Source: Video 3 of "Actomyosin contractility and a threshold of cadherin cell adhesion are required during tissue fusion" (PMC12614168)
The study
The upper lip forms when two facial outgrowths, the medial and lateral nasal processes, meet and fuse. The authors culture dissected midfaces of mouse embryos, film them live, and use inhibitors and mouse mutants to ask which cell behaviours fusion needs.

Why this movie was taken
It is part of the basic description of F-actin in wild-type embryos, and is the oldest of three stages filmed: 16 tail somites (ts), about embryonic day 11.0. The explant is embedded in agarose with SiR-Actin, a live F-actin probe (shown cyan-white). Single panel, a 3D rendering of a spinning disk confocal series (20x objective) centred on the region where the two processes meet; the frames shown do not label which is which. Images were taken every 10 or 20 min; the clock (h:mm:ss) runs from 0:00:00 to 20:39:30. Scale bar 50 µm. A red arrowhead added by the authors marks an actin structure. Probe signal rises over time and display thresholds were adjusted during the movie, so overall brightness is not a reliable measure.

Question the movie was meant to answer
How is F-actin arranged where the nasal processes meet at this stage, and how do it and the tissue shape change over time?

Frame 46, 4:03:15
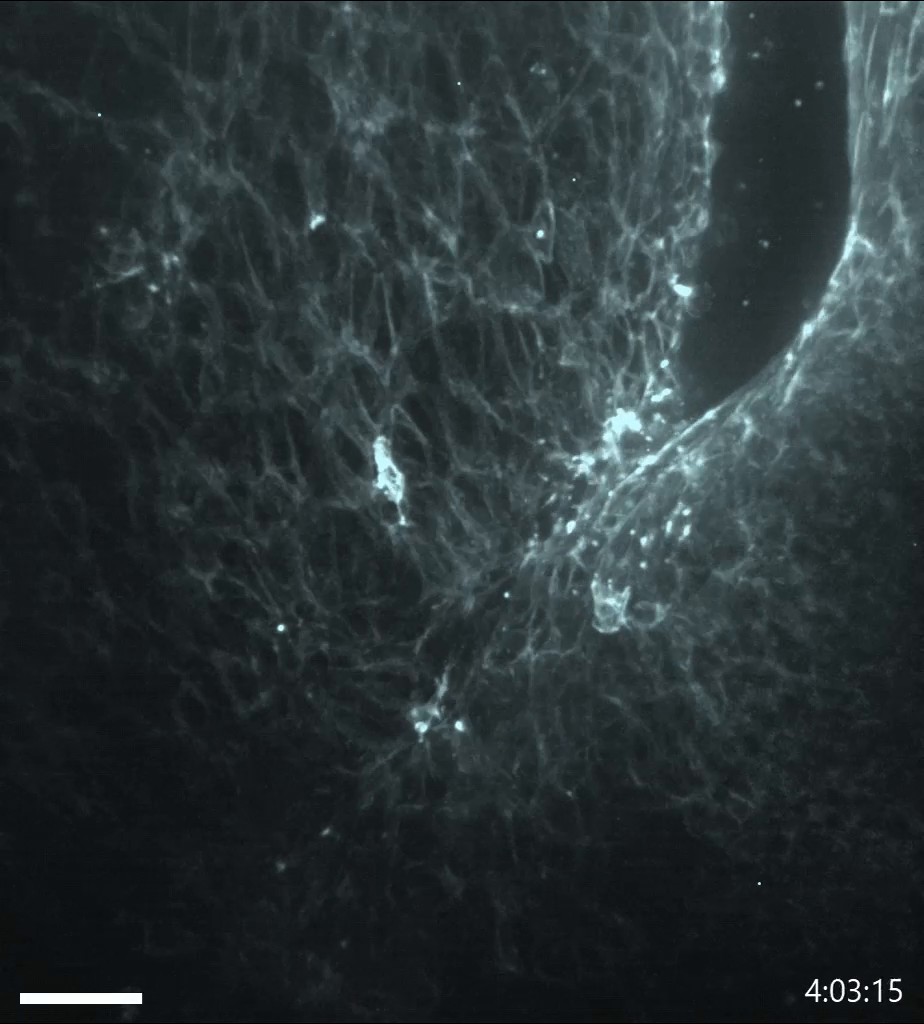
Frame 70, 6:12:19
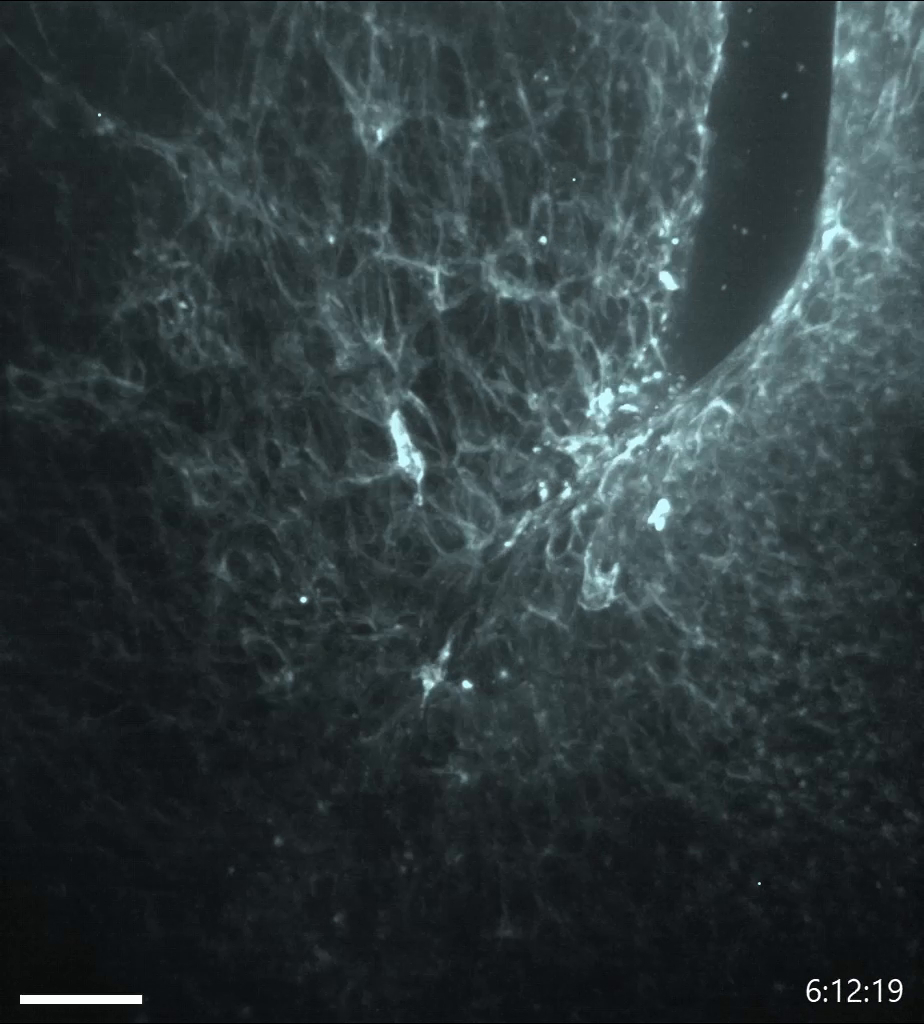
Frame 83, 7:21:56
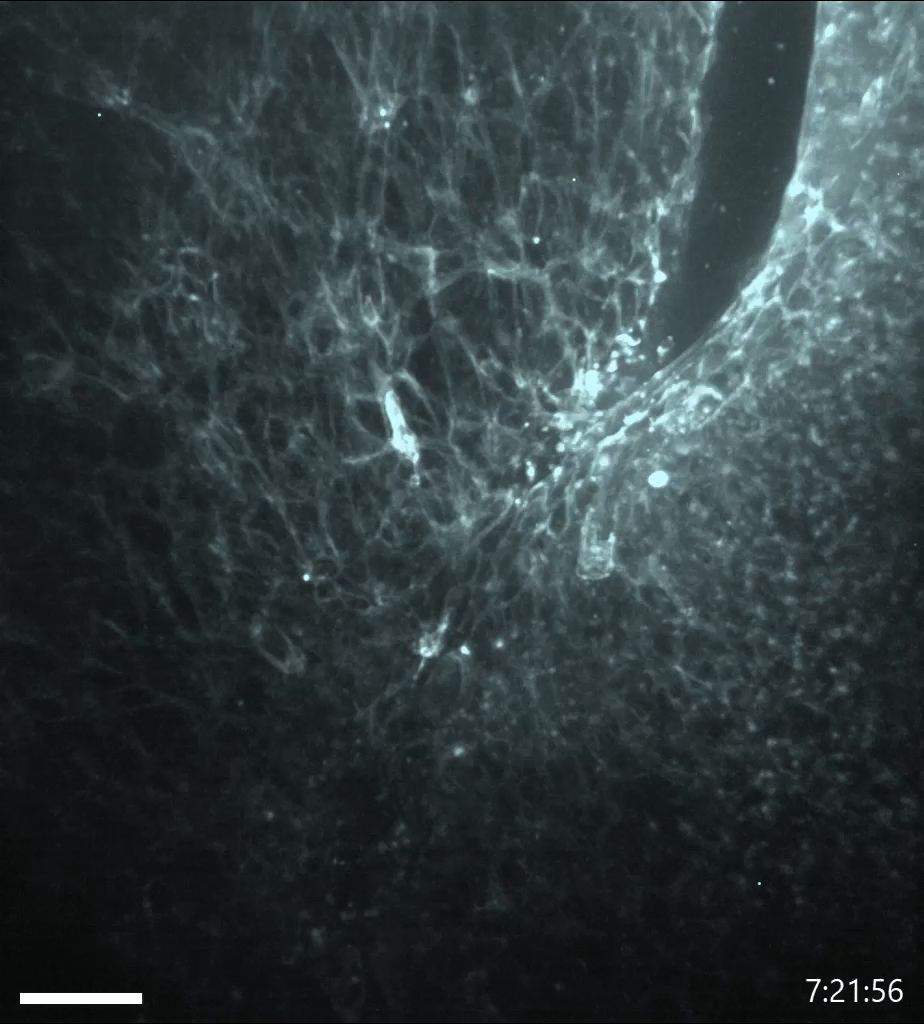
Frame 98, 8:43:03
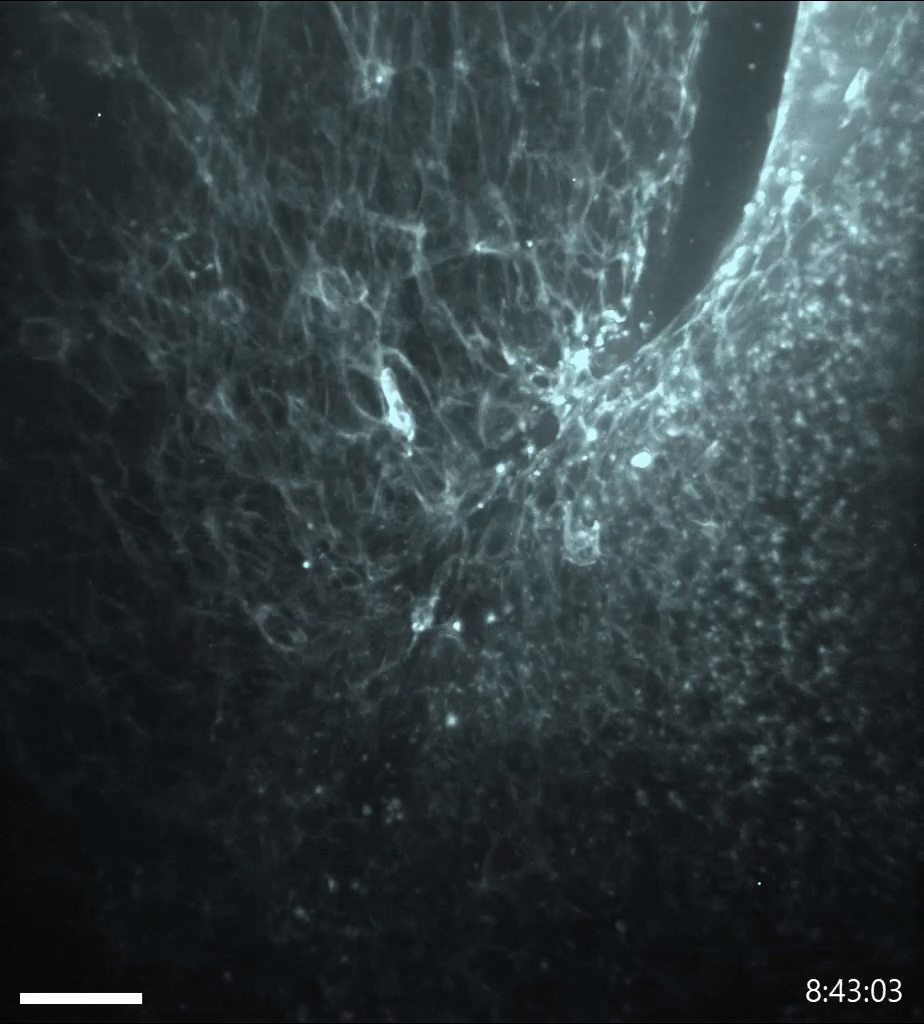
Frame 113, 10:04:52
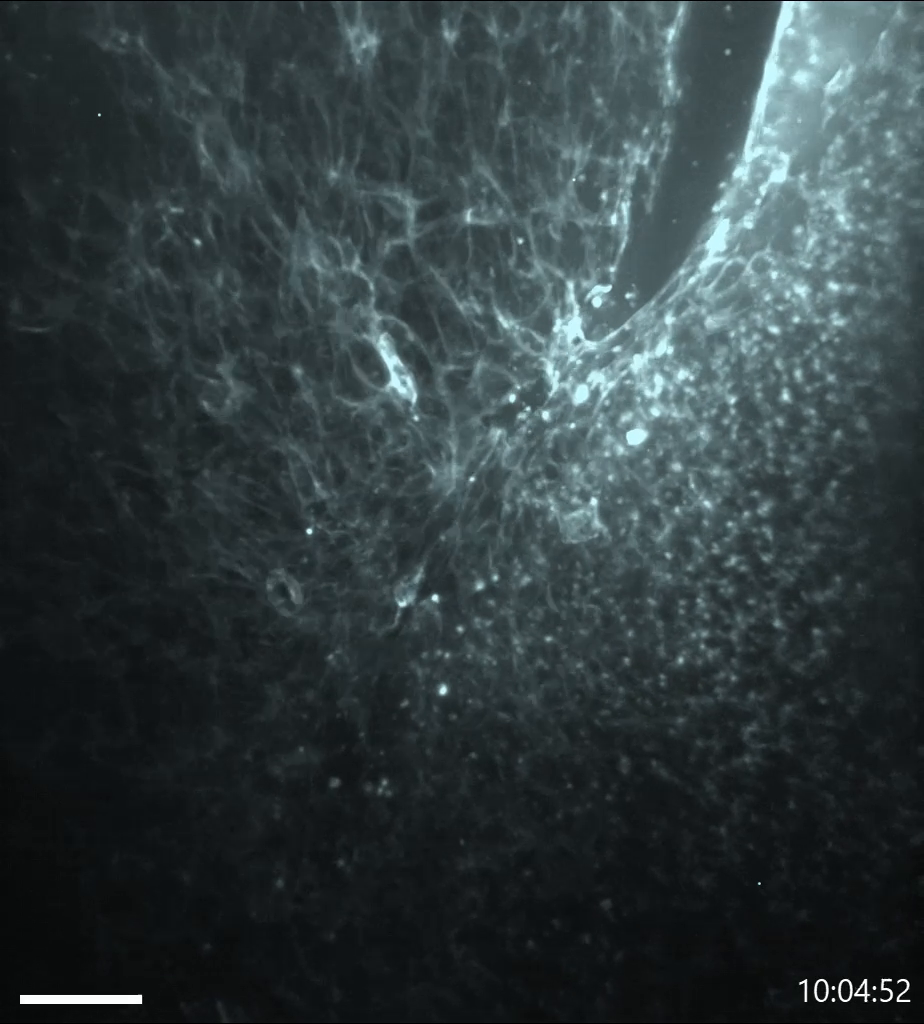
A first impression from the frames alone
The flank changes from a cell mesh to strands converging on one contact site. Seen: up to about 8-9 h the flank is mostly a mesh of cell outlines with variable orientation. From about 12 h it is increasingly made of long strands, and by 16-20 h these run toward the elongated cell and vertex over more than 100 µm. The pattern persists after cross-seam convergence stops at about 17:14 and the arc fades. Established: cells and actin often align along the main tension or stretch axis. Inference: a local contractile node may have drawn the flank inward and left a lasting alignment. Directed mesenchymal migration toward the seam, or exposure of a deeper mesenchymal layer, could look the same.

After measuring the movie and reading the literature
Lip-fusion flank grows more streaked, barely converging
In the one embryo filmed at this stage, actin strands beside the closing nasal slit, already partly parallel by about 3 hours, became moderately more aligned and turned by about 20 degrees, fanning only weakly and not pointing at one cell; the cause is untested.

What caused the change could not be tested: the file is a single 3D rendering with adjusted thresholds, with no depth slices, layer label or mechanical test, and only one embryo at this stage.

What is seen. The flank is the lateral nasal process (Fig. 1E). Its actin becomes more streaked: nematic order about the tracked cell rises from 0.27 at 2-6 h to about 0.43 at 16-21 h, against 0.05 for an isotropic mesh. Between 10 and 19 h order rises and the axis turns in 3 of 3 sectors. Two parts of the first description need correcting. The early flank is already partly aligned, although fixed tiles stay flat to 12 h and rise only afterwards, as the first reader said, and coarse filtering gives a smaller, non-monotonic rise. And the strands do not run to the elongated cell: strand angle changes at 0.36 of the rate of a true fan, up from 0.21, and the best focus lies beyond the cell in 8 of 8 time points from 9.9 h, scarcely better than one parallel direction. Some convergence toward the seam does appear; a fan on one site does not.

What might explain it. Inward dragging by a contractile node is unsupported: tracked tissue moved 6 um inward at 4-7 h, before the change, then kept its distance. Tension without movement remains possible, and order was lower with blebbistatin than with DMSO in one embryo each. My preferred reading, at about 40%, is a pre-aligned flank that turns partly with the closing processes. Features rotate the right way from 10 to 16 h, but rotation fails in the lower sector, full deformation predictions fail for the angle, and features also rotate from 4 to 10 h while the strands do not. Deeper fibres showing through are a serious rival: texture becomes finer and patch matching falls after 13 h.

Other movies. A similar aligned, weakly fanned flank is present in 2 of 2 younger non-inhibited movies, where order ends lower than it began, so the late rise repeats in 0 of 2. Inhibitor movies still show aligned flanks, the Y-27632 one on only 4 tiles.

Literature. The source paper reports long multicellular cables through the LNP from the fusion site. Radial cell arrangement at a zipper is known from mouse neural tube (PMC7008250). What is left is a measured, modest change of orientation in one embryo. Fig. 2, which shows the 9ts inhibitor experiment, was not opened.

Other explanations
1. Gradual replacement of the surface mesh by finer deeper fibres, or focus/threshold change: about 25%.
For: finer texture across strands, 3.2 to 2.5 um; polygonal outlines fade after about frame 158; patch match over 1.5 h falls from 0.46-0.58 to 0.36-0.40 after 13 h; feature survival falls to 176 of 209; thresholds adjusted.
Against: no sudden switch; match stays far above null (about 0). Not testable without z slices.

2. Active cell-shape or actin remodelling in place, with or without tension: about 20%.
For: lower flank strands turn 22 deg while features rotate -2; stretch axes (77, 36, 93, 7 deg) do not match the strands.
Against: needs the layer rival excluded; transport estimates are noisy.

3. Local contractile node drawing the flank inward and leaving passive alignment (first reader): about 10%.
For: inward movement of 6 um at 4-7 h and 9 um at 3-8 h by dense flow with area ratio 0.72; blebbistatin order is lower than DMSO about the vertex (0.13-0.19 against 0.34-0.42) and slightly lower in tiles (0.27-0.39 against 0.35-0.47), 1 embryo each.
Against: that approach precedes the effect; later distance changes are -0.4, +0.4, +1.2, +3.2 um; elongation is small (0.91-1.07 after 7 h; dense flow gave ratios up to 1.7, also off the strand axis). The blebbistatin vertex value is geometry-sensitive. Tension without displacement is not excluded.

4. Directed mesenchymal migration: under 5%; no net approach, no layer marker.

5. Noise or brightness artefact for the late rise: under 5%.

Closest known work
PMC12614168 (opened, source): same tissue; long multicellular cables spreading through the LNP from the junction at 10ts, zippering cable at 16ts. Left as new: only numbers for flank orientation at 16ts in one embryo.
PMC7008250 (opened; nearest other paper): mouse neural tube zippering; about seven wedge-shaped surface ectoderm cells arranged radially at the zipper point, and elongated cells after leaving it. Same: cell arrangement organised about a fusion point. Differs: truly radial and local there; here near-parallel over about 100 um.
Search results only, not opened: PMC4388528 (live palate fusion, actomyosin-driven convergence), PMC8126411 (chick frontonasal cell movements), PMC12183768 (tissue alignment in optic fissure closure).

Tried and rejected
- Fixed-target radial order (-0.2 to +0.4): mixes tissue motion into a static window.
- Dense TV-L1 flow strain: larger (ratio up to 1.7) than feature tracking (about 1.1); checked only on the cell's motion. Its failed predictions are reported, but it is not relied on for size of strain.
- Loss of flank order in blebbistatin about the vertex (0.13-0.19): not used as loss, since tiles in the same movie are 0.27-0.39.
- Sector affine prediction of strand angle: inconsistent; counted against my reading.
- Videos 6 and 7: 4 tiles each, and the inhibitor movie is more aligned than its control; too few to conclude from.
- My first draft gave the turning explanation 65% and said there was no change of timing near 12 h; both withdrawn on re-reading checks.

